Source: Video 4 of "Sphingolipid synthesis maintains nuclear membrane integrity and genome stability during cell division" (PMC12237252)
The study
The authors block the making of sphingolipids, a class of membrane lipids, in yeast and human cell lines, and examine the nucleus and cell division. Myriocin is a specific inhibitor of serine palmitoyltransferase (SPT), the enzyme that carries out the first step of sphingolipid synthesis.

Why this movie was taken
It is the drug-treated half of a pair; Video 3 shows the same cell line in the same medium without the drug. Living human RPE-1 cells (untransformed retinal pigment epithelial cells) are kept at 37°C in medium with lipid-depleted serum and 5 µM myriocin; the related figure gives 20 h of myriocin. No dye or fluorescent tag is used: a Nanolive microscope builds the image from refractive index, so grey levels reflect refractive index, not a particular molecule. The authors chose this method to see the nuclear envelope directly. Single greyscale panel; one frame every 5 min, played at 1 frame per s according to the caption. No clock or scale bar is visible in the frames supplied, and the total duration is not stated.

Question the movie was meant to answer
How do the cells and their nuclei look and behave over time, including through any division, when SPT is inhibited?

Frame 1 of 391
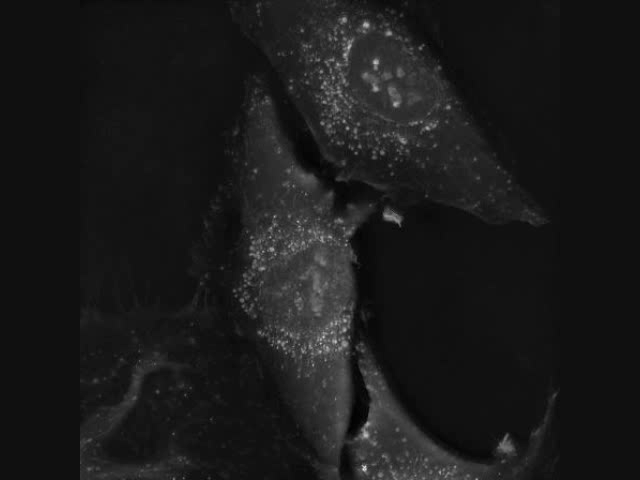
These RPE-1 cells are flat, spread epithelial cells, and each nucleus is bounded by a double membrane continuous with the ER. SPT, also in the ER, condenses serine with palmitoyl-CoA to begin sphingolipid synthesis. Myriocin blocks that step, and lipid-depleted serum limits uptake from outside, so existing sphingolipids should decline through turnover and dilution. The test is whether the envelope keeps its shape through interphase, and whether it can be dismantled and rebuilt around the chromosomes when a cell divides.

At this point the cells are alive-looking, attached and spread, with tapered ends. The upper cell is in interphase: its envelope forms a thin, continuous, smoothly oval rim around several dense bodies, almost certainly nucleoli, where protein and RNA raise refractive index. The central cell is harder to stage. Its granules crowd around a large cleared nuclear region, but the rim is indistinct and the dense material inside is elongated. This is probably an interphase nucleus in a thicker cell or slightly out of focus, though early mitosis cannot be excluded from one frame. The perinuclear granules are probably lipid droplets with some lysosomes or endosomes; without a label they cannot be separated, nor attributed to myriocin. No gross nuclear deformity is evident in the upper cell.

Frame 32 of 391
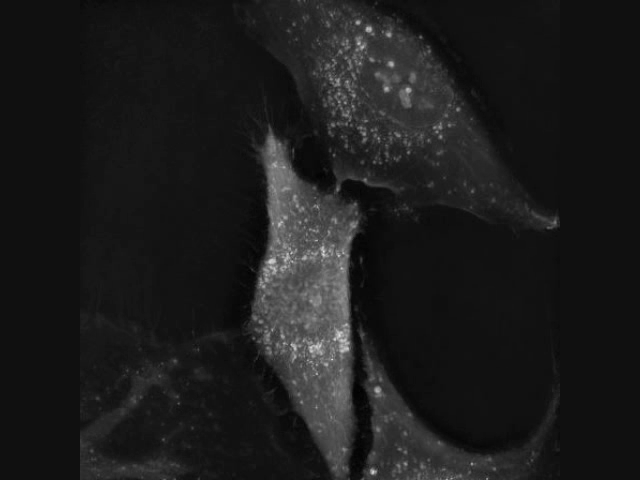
The central cell is entering mitosis, so myriocin has not prevented it from starting division here. Its nuclear interior changes from smooth, with elongated dense bodies, to a mottled, thread-like texture, and by now only a small dense remnant is left. This fits prophase: CDK1-cyclin B activity condenses chromatin and shuts down rRNA transcription, so nucleoli disperse. At the outset, with its nucleoli still present, the cell was probably in late G2 or the first moments of prophase.

The cell margin also pulls in, most abruptly near the end, leaving fine retraction fibres anchored where it had spread. Focal adhesions are probably disassembling while cortical actomyosin tightens. The higher cytoplasmic signal probably reflects thickening as the cell begins to round.

Granules remain excluded from the nuclear region, but its rim is unclear, so envelope breakdown cannot be called. The upper cell stays in interphase, with nucleoli and an oval nucleus. Each recorded time point is held for about ten frames, so these changes span four 5-minute steps, about 20 minutes.

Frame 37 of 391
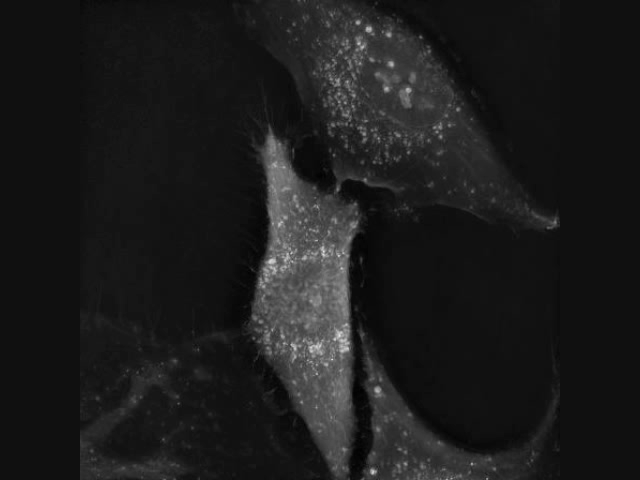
The dividing cell shows no new step here. It still looks like prophase, with mottled chromatin, a single dense remnant that is probably nucleolar, and granules held outside the nuclear region. Its tapered ends and retraction fibres also keep their positions, so rounding has not visibly advanced.

This stillness should not be read as a myriocin-induced mitotic delay. Even the small granules in the interphase neighbour keep the same arrangement, whereas lipid droplets, lysosomes and endosomes in living cells normally shift noticeably within 5 minutes through motor transport and diffusion. The simplest explanation is that these frames repeat one recorded time point, so little or no biological time has passed. Envelope breakdown in the dividing cell therefore remains undecided, while the neighbour's smooth oval envelope and nucleoli give no new evidence of a nuclear defect.

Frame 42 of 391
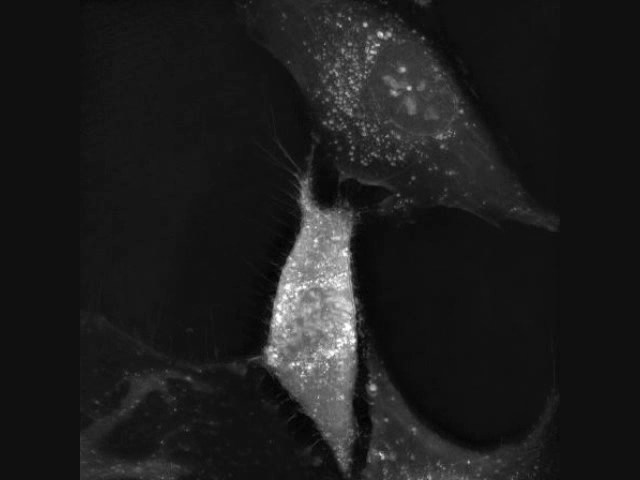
The central cell moves further into mitosis, probably through late prophase into prometaphase. The dense nucleolar remnant is no longer distinguishable, and the fine mottling has given way to coarser strands and clumps with darker gaps between them, as expected when condensin compacts chromatin into separate chromosomes. Envelope breakdown is probably under way or just done, since no continuous rim is visible, but this cell's rim was unclear earlier too. The granules still circling this region don't settle it: a forming spindle and its surrounding ER membranes also exclude organelles.

The cell has also pulled in its upper end and narrowed, leaving long retraction fibres that mark its former attachments. Its overall rise in refractive-index signal fits a thickening body, driven by cortical actomyosin and loss of adhesions.

The neighbour's granules and nucleoli have rearranged, so real time has passed here. Its envelope stays a smooth oval, so myriocin has produced no visible interphase deformity in this cell.

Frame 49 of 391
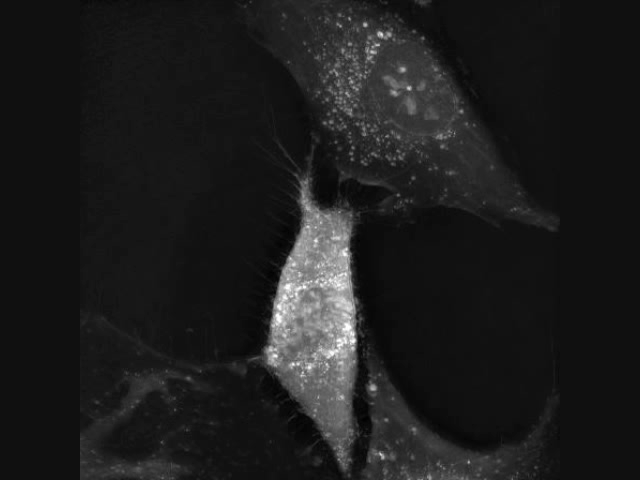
The dividing cell takes no visible step here. Its coarse chromatin clumps, the ring of granules around them and every retraction fibre stay in place, and the neighbour's granules and nucleoli are equally still. As before, this is almost certainly one recorded time point shown repeatedly, so it says nothing about mitotic arrest or slowing under myriocin.

The repeats do help with pace. If each held image is one 5-minute sample, the preceding change, in which the nucleolar remnant disappeared, the chromatin coarsened and the upper end retracted, probably took about 5 minutes. In untreated human cells, late prophase to prometaphase also takes only minutes, so nothing yet points to a slow mitotic entry.

Envelope breakdown is still probable rather than shown, and the cell is still elongated, so rounding is incomplete. The neighbour's smooth oval envelope is the same observation again, not further evidence that interphase nuclei are unaffected.

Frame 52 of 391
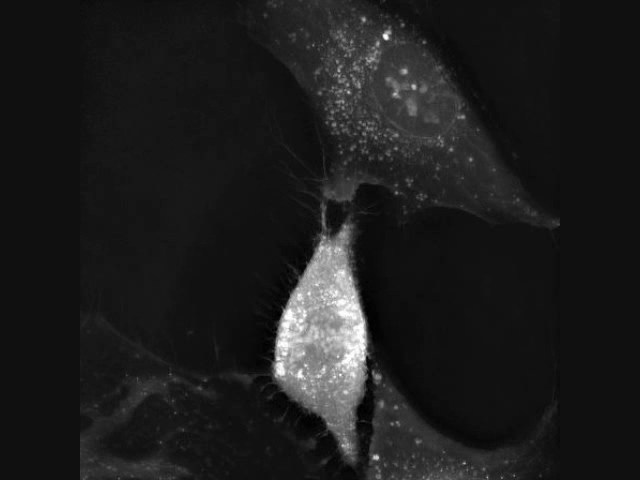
The dividing cell is now most likely in prometaphase. The scattered coarse chromatin has gathered into a textured band across the cell's middle, with a smoother, granule-poor zone on each side along the long axis. This is what chromosomes drawn toward an equator by kinetochore microtubules would look like, with the two zones being the halves of a forming spindle. The band is still broad and uneven, so alignment is incomplete. Since microtubules need access to the chromosomes, envelope breakdown is now more likely, though neither spindle nor envelope is seen directly.

Rounding also advances: the upper end narrows and withdraws, the middle bulges, and refractive-index signal rises, consistent with a contracting cortex and thickening cell. Thin strands still tether it to the interphase neighbour, whose edge has pushed into the vacated space.

The neighbour's granules have moved, so this is a new time point, probably about 5 minutes on. Its envelope remains a smooth oval. Myriocin has not visibly blocked mitotic progress so far.

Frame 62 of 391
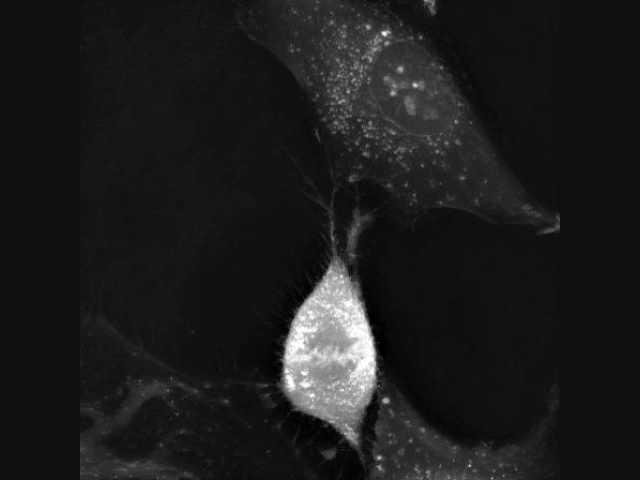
The dividing cell is now in late prometaphase or metaphase. The broad chromosome band has tightened into a narrower, jagged plate across the middle, flanked by two smoother, granule-poor zones that are clearer than before and taper somewhat toward the cell's ends. This is the layout of a bipolar spindle: opposing pulls on sister kinetochores and polar ejection forces on chromosome arms would bring the chromosomes to the equator, while dense microtubules keep organelles out. The ragged edge is probably protruding arms or chromosomes not yet fully aligned. I see no separated sets, so anaphase has not visibly begun. The plate and spindle-like zones make envelope breakdown very likely, despite myriocin.

The body shortens and rounds further, leaving thin tethers and a faint process above. The spindle probably lies along the cell's long axis, possibly guided by retraction-fibre tension. The neighbour's edge has withdrawn from the gap, but its nuclear envelope remains smooth and oval. One new time point, probably about 5 minutes, gives no sign of stalled alignment.

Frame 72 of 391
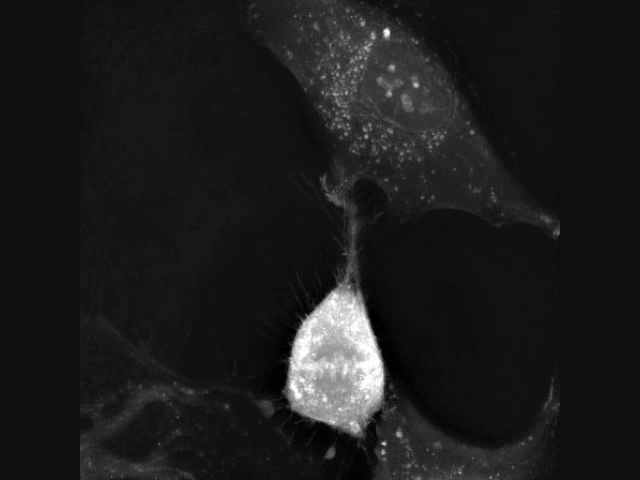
The dividing cell holds its chromosomes at the equator, most likely in metaphase. The jagged plate now resolves into a row of short, roughly parallel bars pointing along the spindle axis, as expected when sister kinetochores are under opposing pull and the arms settle between the two half-spindles. The granule-poor zones still flank it, the one nearer the interphase neighbour now forming a broad cap. Bars lengthened along this axis could also mark the very start of anaphase, but I see no gap between two sets. Remaining in metaphase for one more sample, probably about 5 minutes, is unremarkable, because the spindle checkpoint normally delays anaphase until all kinetochores attach.

Rounding continues as the cell withdraws its far tail and shortens, probably through cortical actomyosin tension, though it stays tapered. A thin strand still leads toward the neighbour, whose edge has advanced again to meet it. The neighbour's nuclear envelope remains smooth and oval.

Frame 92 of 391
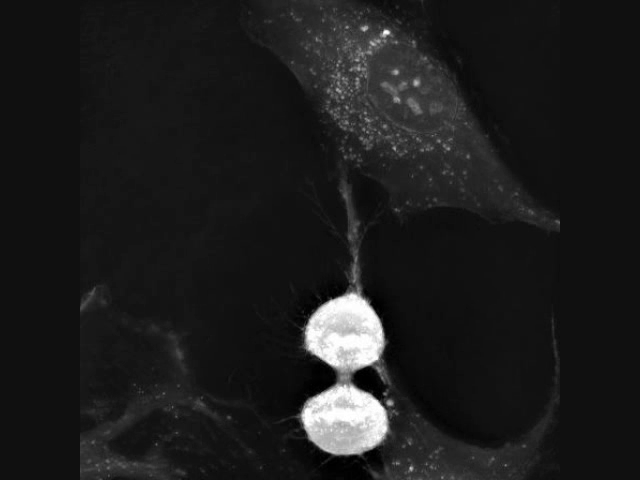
The cell has satisfied its spindle checkpoint, separated its chromosomes and nearly pinched in two. First, two comb-like chromosome sets pull apart across a smooth gap, as expected once APC/C triggers separase to cut cohesin; the gap is probably filled by the central spindle. No obvious lagging chromosome crosses it, though a fine bridge could be missed. At the next time point a deep furrow leaves two similar-sized, rounded daughters joined by a narrow neck. RhoA, activated at the equator by central-spindle signals, probably drives this actomyosin ring.

New images appear about every ten frames. If each is 5 minutes, late prophase or prometaphase to anaphase took roughly 20 minutes, typical of untreated RPE-1 cells in other work, and the furrow cut in within about 5 more. Myriocin has not visibly blocked segregation or ingression here.

Each daughter shows a transverse band that probably includes telophase chromatin, but no nuclear rim is discernible, so envelope rebuilding remains untested. The neighbour's nucleus stays oval.

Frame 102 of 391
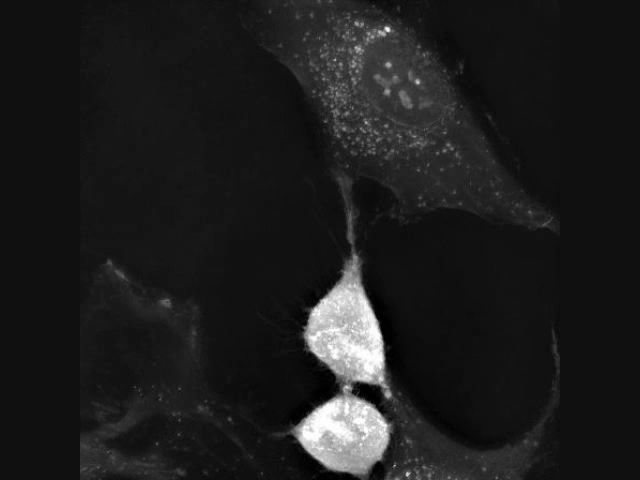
The two daughters are leaving mitosis and starting to respread, with the furrow nearly fully closed. The neck has shrunk to a thin bridge carrying a small dense knot, probably the forming midbody, where the ring has compacted the central-spindle microtubules. Abscission is not visible, and in other human cells it usually takes an hour or more after this stage.

The upper daughter stretches into a cone along the tether toward the interphase neighbour, while the lower one extends a point along a retraction fibre on one side. Falling CDK1 activity probably lets cortical tension relax and adhesions rebuild, with old fibres guiding where each cell spreads. Their lower refractive-index signal fits thinning.

The transverse bands have become patchy and tilted. Chromatin may be decondensing, but granules returning to the cell centre could also blur them. A thin bright line in the upper daughter is too ambiguous to call an envelope, so nuclear rebuilding under myriocin remains unresolved. One new time point, probably 5 minutes, separates these states.

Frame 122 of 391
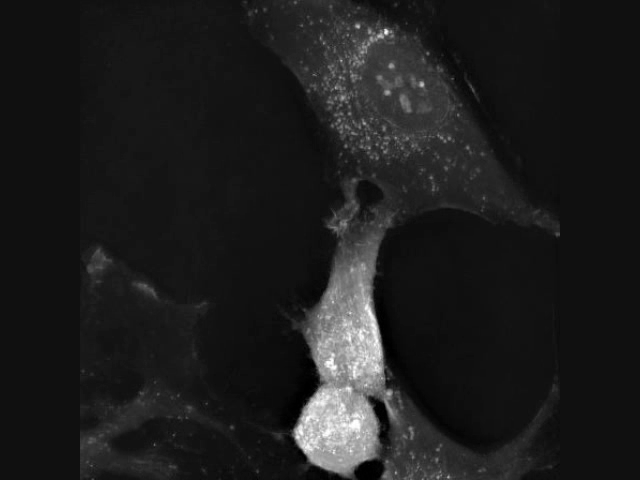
The daughters are leaving mitosis unequally. The upper one spreads quickly, pushing a thinning, ruffled front along the old tether until it reaches the interphase neighbour, probably by Rac- and Arp2/3-driven actin assembly and new adhesions. Faint streaks along this extension may be actin bundles or mitochondria. The lower daughter has lost its side point and stays round, so its cortex is probably still tense or its adhesions weak; one pair cannot tie this difference to myriocin.

The gap between them closes early in the interval and the dense knot disappears from view. A clear boundary persists, so they have probably pressed together, hiding the midbody, rather than fused by furrow regression. Abscission cannot be judged.

The chromatin bands are gone, probably through decondensation under returning granules. About 20 minutes after anaphase, untreated cells have usually resealed their envelopes, but these thick cells show no readable rim, so nuclear rebuilding remains untested. The line seen earlier in the upper daughter did not persist, giving no support for an envelope. The neighbour's nucleus stays oval.

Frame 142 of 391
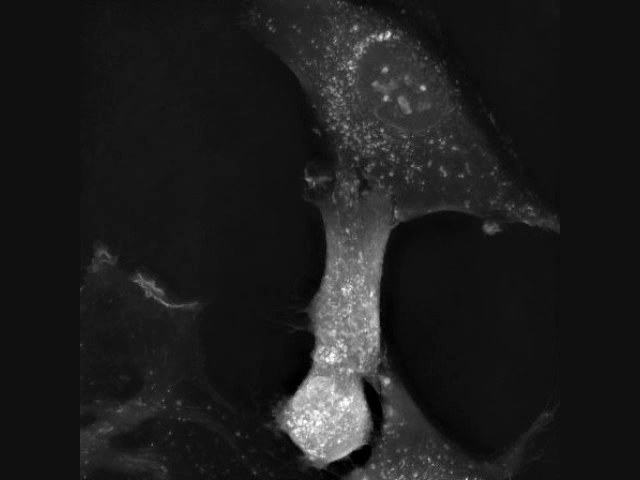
The upper daughter is flattening into interphase shape. Over two new time points, probably 10 minutes, it broadens into a column, closes the ruffled gap against the interphase neighbour and meets it along a wide front. As it thins, its refractive-index signal falls and individual granules become readable, gathering in clusters, one close to the sister. Dynein probably draws lysosomes or other organelles toward a centrosome there, but that is a guess.

The lower daughter lags but is no longer simply round. It becomes angular and pushes a small ruffled margin outward on one side. A smoother, granule-poor patch appears in its half facing the sister, while granules collect on the other side. This could be a reforming nucleus, but without a continuous rim or nucleoli it remains a candidate.

The boundary between sisters, sharp before, is now partly blurred. Overlapping spreading edges could explain this; furrow regression is less likely but not excluded, so my earlier confidence in their separation should soften. The neighbour's nucleus stays oval.

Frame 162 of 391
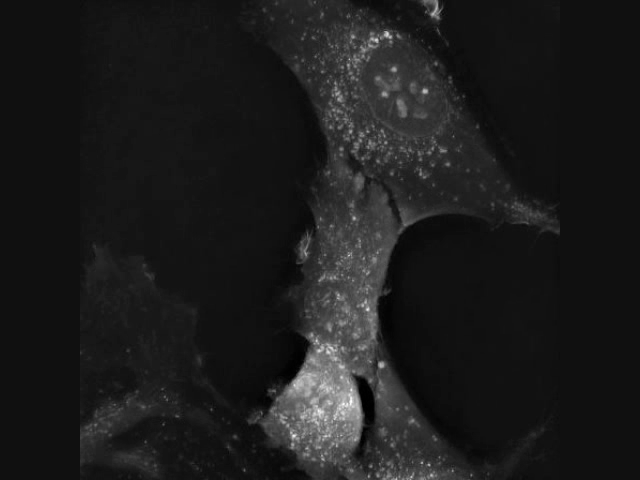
Both daughters are now respreading, the upper one well ahead. Over two new time points, probably 10 minutes, the upper daughter widens and thins, most clearly in the second step, and puts out a faint lamella and a small ruffle along its free side, probably by Rac- and Arp2/3-driven actin assembly. Its contact with the interphase neighbour partly reopens as a narrow cleft, so that junction is not yet stable.

Thinning exposes a rounded region near the sister, ringed by granules and holding several soft dense spots. It is the best candidate yet for a reforming nucleus, with the spots perhaps nascent nucleoli, but organelles lying above it could look similar and no continuous rim is visible. Envelope shape after this division therefore remains unjudged, about 40 minutes after anaphase.

The lower daughter goes from angular to a broad-based wedge and its signal falls, so its lag was a delay rather than a failure to respread. Its smooth patch persists only weakly. A sharp step in signal still divides the sisters, favouring separate cells over furrow regression. The neighbour's nucleus stays smoothly oval.

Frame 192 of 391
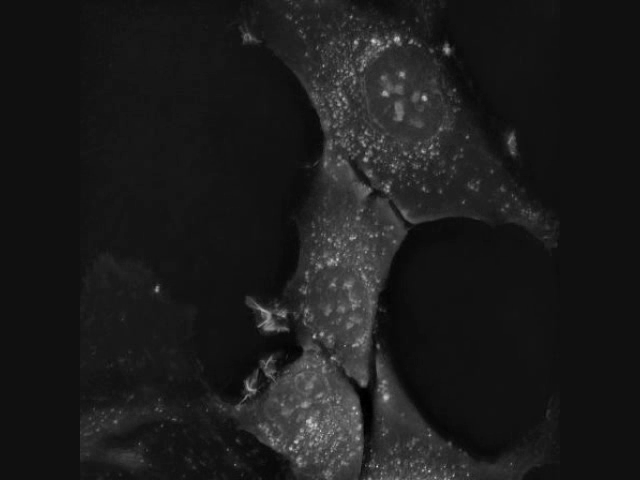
The daughters are now entering interphase and rebuilding nuclei, roughly 55 minutes after anaphase if each new image is 5 minutes. As the upper daughter thins, its candidate nucleus becomes convincing: an oval, granule-free region holding many small dense bodies, with a faint rim along part of its edge. These bodies are probably nucleoli re-forming as rRNA transcription resumes; in other human cells, such small early-G1 nucleoli later merge. The outline shows no gross deformity, but it is too incomplete to rule out subtle envelope defects under myriocin.

The lower daughter stays compact at first, then flattens and loses refractive-index signal, and in the last sample parts of its nuclear rim appear around several dense bodies. Just inside the side facing the sister lies a small ring around one dense body, about a quarter of the nucleus across. This could be a fold or lobe of the new envelope, or membrane lying over it; one sample cannot decide.

Both daughters raise ruffles on their free side, probably by branched-actin assembly. A cleft opens between them in the last step, arguing strongly against furrow regression, although a remaining contact could hide an uncut bridge. The neighbour's nucleus stays smoothly oval.

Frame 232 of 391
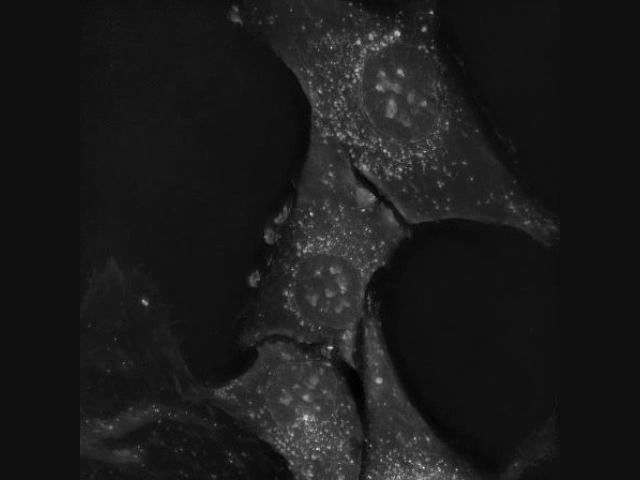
Both daughters have now rebuilt readable nuclei, probably about 75 minutes after anaphase at 5 minutes per new image. The upper daughter's partial rim becomes a nearly continuous, smoothly round-oval outline. The lower daughter, after its lag, shows a thin curved rim around a granule-free interior of similar size; the small ring inside it does not persist. Such clean organelle exclusion suggests that both envelopes are closed, although sealing itself cannot be seen. The dense bodies, probably nucleoli, look fewer and chunkier in the upper nucleus, consistent with growth and fusion in early G1. The upper nucleus shows no gross lobing, and neither looks fragmented, but granules hide the lower nucleus's far end. Myriocin has therefore not prevented envelope rebuilding in this division; shape defects in the hidden part, or finer ones, remain possible.

The upper daughter sends ruffles along its free side, then fills in behind them with a thin lamella that spreads alongside its sister. A cleft now separates most of their border, but a small dense body in it, possibly a midbody or its remnant, leaves abscission undecided. Granules gather beside the lower nucleus, away from the sister, perhaps around its centrosome. The neighbour's nucleus stays oval.

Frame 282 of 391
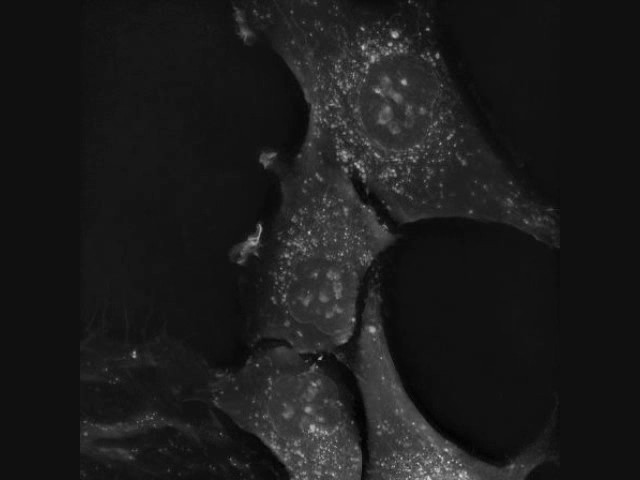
Both daughters' nuclear envelopes are losing their smooth outline as early G1 proceeds, probably about 100 minutes after anaphase. The upper daughter's round-oval rim develops a bump on the side facing the sister, then a scalloped lower edge that persists across several new time points, so this is unlikely to be flicker. The sister's rim becomes clearer and, late in the interval, shows a notch on the side facing the second cell's arm, setting off a small lobe next to the granule cluster. The envelopes formed, but their shape did not hold.

One possibility is that the envelope's lipid composition or lamina attachment poorly supports nuclear growth when SPT is blocked. Pressure from the nearby arm could also fold it, although the upper nucleus's scallops face the sister rather than the arm. Ordinary early-G1 remodelling is a third option, and two nuclei in one movie cannot decide. No rupture is visible. The interphase neighbour's envelope stays oval.

The upper daughter's nucleoli become clumped, some forming an elongated group, consistent with fusion. Its free-side ruffles repeatedly form and disappear, probably through actin turnover. The small dense body persists between the sisters, leaving abscission unresolved.

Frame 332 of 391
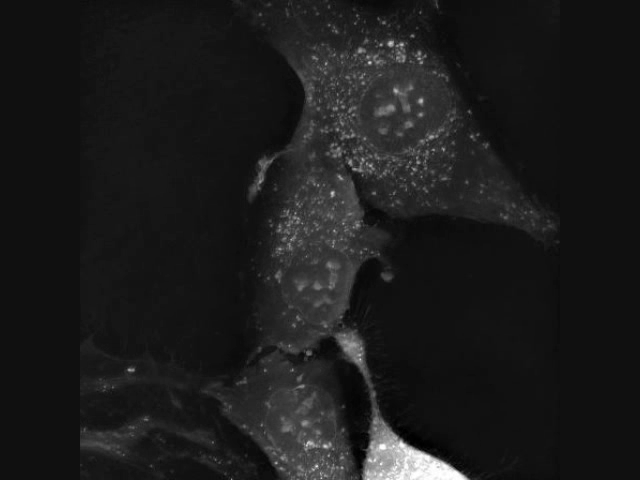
The upper daughter's nuclear distortion peaks and then eases, while a second cell beside the sisters pulls in and thickens. About two time points into the interval, a deep notch sets off a separate lower lobe on the upper nucleus; over the next three it shallows to an uneven shoulder. The lower daughter's nucleus starts with its own notch and lobe on the side facing the second cell. By the end that notch is no longer distinct, leaving a broadly oval rim with a shallow dip toward the sister. Both envelopes therefore deform and relax over overlapping periods, whereas the interphase neighbour's stays oval.

The second cell's arm flanks the daughters at the peak, then slips back past the upper one and thins to a strand ending in a small bulb held at that daughter's corner. The easing follows this withdrawal, so mechanical loading may contribute, but the upper notch faces away from the arm, and myriocin or early-G1 remodelling remain open. Retraction fibres and a steep late rise in refractive-index signal make the second cell's entry into mitosis likely; its nucleus is out of view.

The upper daughter extends a lamella and a small knob into the freed space, probably because contact inhibition is relieved there. The dense body between the sisters persists, leaving abscission undecided.

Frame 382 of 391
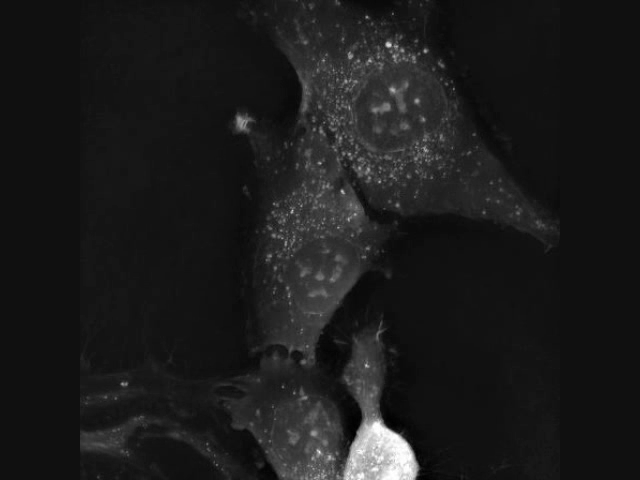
The upper daughter's nuclear envelope regains a broadly oval outline, now roughly 150 minutes after anaphase, so the distortion was largely reversible with SPT still inhibited. Its uneven lower shoulder fades over several time points after the second cell's bulb lets go of the adjacent corner. Local pulling or pressure may therefore have contributed, though nuclear growth or early-G1 remodelling fits too. In the last two samples the end toward the sister becomes narrow and flat, where the cell itself is tapering, so the shape is not fully smooth. Its nucleoli stay as several distinct clumps.

The second cell rounds into a compact, high-index body, making mitosis more likely, but its chromosomes cannot be read. Its freed bulb withdraws on a thin strand, then in the last step swells, loses signal and gains a thick neck. Cytoplasm probably flows back into it, through cortical pressure or early respreading; mitotic exit is unproven.

The sisters extend finger-like contacts across arched gaps, perhaps beginning new junctions. Beside the dense body between them, a tiny ring now sits at the upper daughter's corner; it could be a midbody remnant or a small vesicle, so abscission remains undecided. The lower nucleus's rim is hard to read at the end, while the interphase neighbour's envelope stays smooth.

